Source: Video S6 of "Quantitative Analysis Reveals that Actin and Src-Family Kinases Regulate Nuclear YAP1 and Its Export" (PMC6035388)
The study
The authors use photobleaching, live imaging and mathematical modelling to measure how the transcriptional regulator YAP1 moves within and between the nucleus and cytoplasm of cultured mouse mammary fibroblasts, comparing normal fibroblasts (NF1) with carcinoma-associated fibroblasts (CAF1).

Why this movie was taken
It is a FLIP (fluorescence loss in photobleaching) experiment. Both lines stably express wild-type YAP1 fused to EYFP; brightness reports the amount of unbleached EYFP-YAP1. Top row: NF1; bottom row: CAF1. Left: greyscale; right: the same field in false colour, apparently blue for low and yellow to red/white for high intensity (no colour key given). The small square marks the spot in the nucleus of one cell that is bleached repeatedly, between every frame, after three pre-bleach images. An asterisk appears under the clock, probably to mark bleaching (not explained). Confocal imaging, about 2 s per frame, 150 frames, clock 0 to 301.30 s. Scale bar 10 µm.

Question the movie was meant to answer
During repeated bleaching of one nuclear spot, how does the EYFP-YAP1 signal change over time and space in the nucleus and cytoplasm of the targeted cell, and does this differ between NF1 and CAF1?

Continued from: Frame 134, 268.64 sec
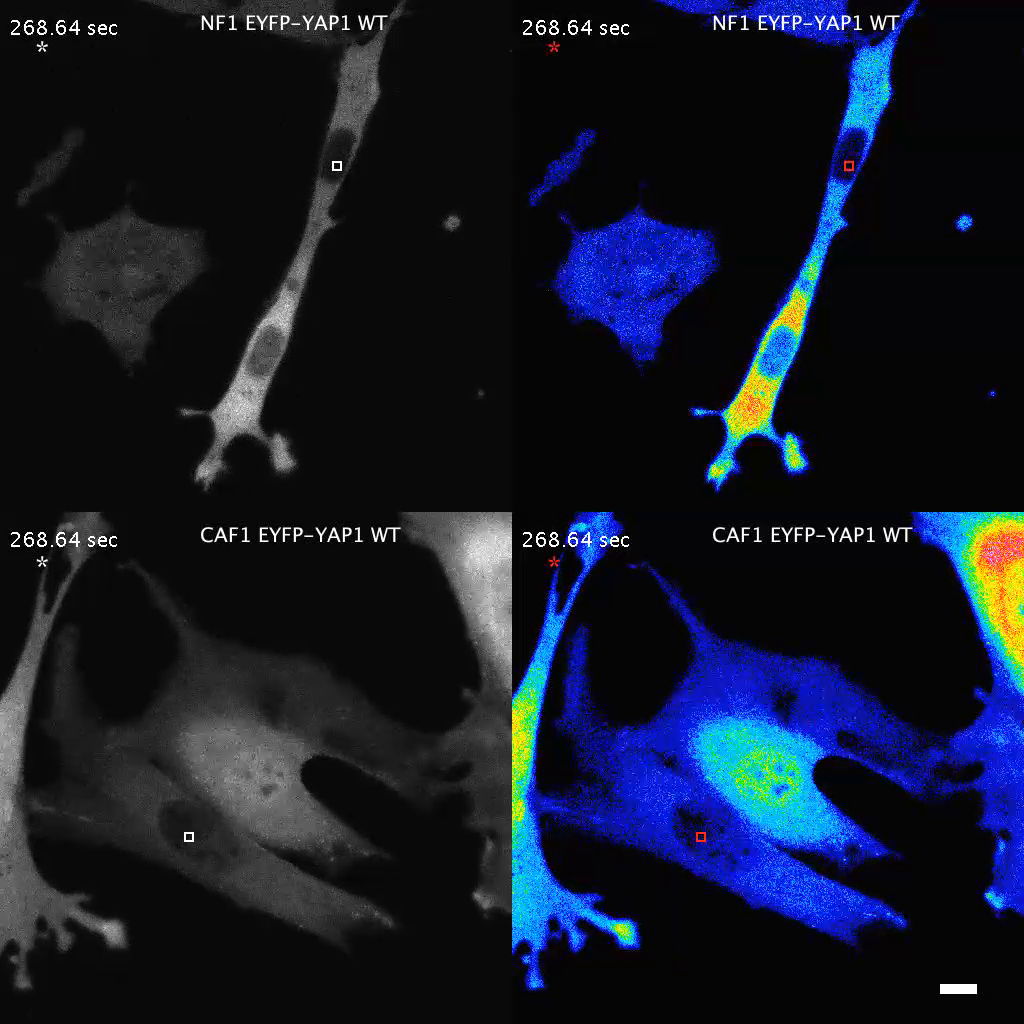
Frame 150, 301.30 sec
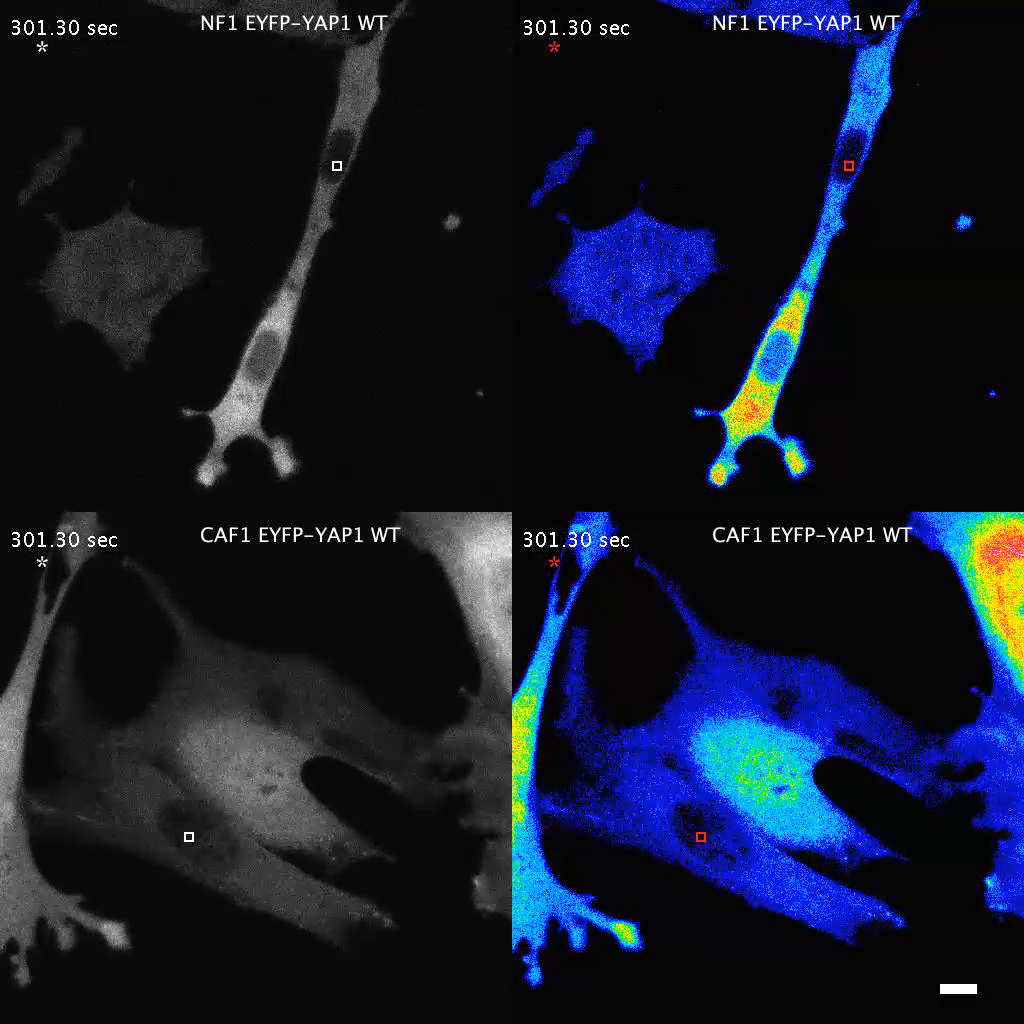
The supply-limited loss continues to the end of the movie without reaching full depletion. In NF1 the targeted nucleus keeps about 15% of its starting signal, some of it probably out-of-focus light, while the strand and the short end still hold nearly half, so nuclear entry remains slower than removal by bleaching. The second nucleus keeps its signal and moves a further 1–1.5 µm toward the far end, about 5 µm in all, while the targeted nucleus stays put. Cell contents there are probably being shifted by the cytoskeleton; this fits two cells but does not prove it. The two larger process tips stay enlarged and brighten, and the lateral spike is reduced to a low bump.

In CAF1 the targeted nucleus keeps about 20% of its signal and its cytoplasm nearly half. The untargeted neighbour retains almost 80%, so imaging contributes but does not dominate.

Overall, both lines show mobile nuclear YAP1 and envelope-limited exchange. The CAF1 nucleus loses half its signal at about 73 s, against about 32 s in NF1, but at matched distances from the spot the early loss is similar, so nuclear size explains much of that delay. Cytoplasmic loss is nearly the same in both. One cell per line, with different shapes and starting levels, cannot establish different import or export rates.

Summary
YAP1 shuttles between cytoplasm and nucleus, and repeated bleaching turns the nucleus into a sink that reveals this traffic. At 0 s, EYFP-YAP1 is mostly cytoplasmic in the targeted NF1 fibroblast and moderately enriched in the nucleus of the targeted CAF1 fibroblast. In both, loss starts at the spot and spreads across the nucleus, so most nuclear YAP1 is mobile. Half the nuclear signal is gone by about 32 s in NF1 and 73 s in CAF1. The cytoplasm then drains steadily, by about a tenth of what remains every 39 s, probably limited by supply across the envelope. The nucleus-to-cytoplasm ratio settles at about 0.2 in NF1 from about 150 s and 0.56 in CAF1 from about 200 s, as expected when entry balances removal. The beam also bleaches cytoplasm above and below the nucleus, so not all cytoplasmic loss is export. At 301 s both targeted cytoplasms keep nearly half their signal, against about 85% in the untargeted NF1 cell and 80% in the CAF1 neighbour, so imaging loss is the smaller part.

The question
Nuclear signal falls within tens of seconds and cytoplasmic signal over minutes. The 0, 36 and 75 s frames show this order, and 114–301 s the supply-limited drain. NF1 and CAF1 differ visibly in the nucleus: the NF1 nucleus is smaller, evens out by about 75 s and ends sharply darker than the strand, whereas CAF1 loses an initial nuclear excess, stays uneven for minutes and ends as a shallower dark oval. Cytoplasmic loss is nearly identical, to about 56% in NF1 and 60% in CAF1 after allowing for fading of untargeted cells. The movie therefore answers the question clearly for these two cells but only partly for the two lines. One cell each, with different shapes, nuclear sizes and starting levels, prevents any conclusion about import, export or binding rates.

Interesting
1. The NF1 strand contains two nuclei about 55 µm apart, yet the far part loses no more signal than an untargeted cell. From about 114 s a step grows at a small dim body about 16 µm short of the second nucleus, while the targeted side drains to about half. Free diffusion should erase so sharp a step, so two abutting cells or a sealed bridge is likely; confidence is fairly high. Membrane staining and FLIP of freely diffusing EYFP would confirm it.

2. The CAF1 nucleus is still uneven at 75 s (about 34% left near the spot, 63% at the far end), while NF1 is almost even (32–39%). At matched distances the two had lost similar amounts up to 36 s, so the longer CAF1 nucleus explains much of this. Transient binding to TEAD could add to it. In a companion movie, one CAF1 cell with TEAD-binding-deficient YAP1 (S94A) lost signal more evenly at comparable distances, which fits binding, but the spot position, nuclear shape and bleaching differed. Confidence in the gradient is high, in binding low to moderate. Size-matched nuclei with wild-type, S94A and free EYFP would test it.

3. The second NF1 nucleus shifts about 5 µm toward the far end by 301 s, more than half of it after 230 s, while the targeted one hardly moves. The cytoskeleton probably pulls or pushes it during migration; the movement is clear, the cause a guess. Imaging actin and microtubules while inhibiting myosin II or dynein would test this.

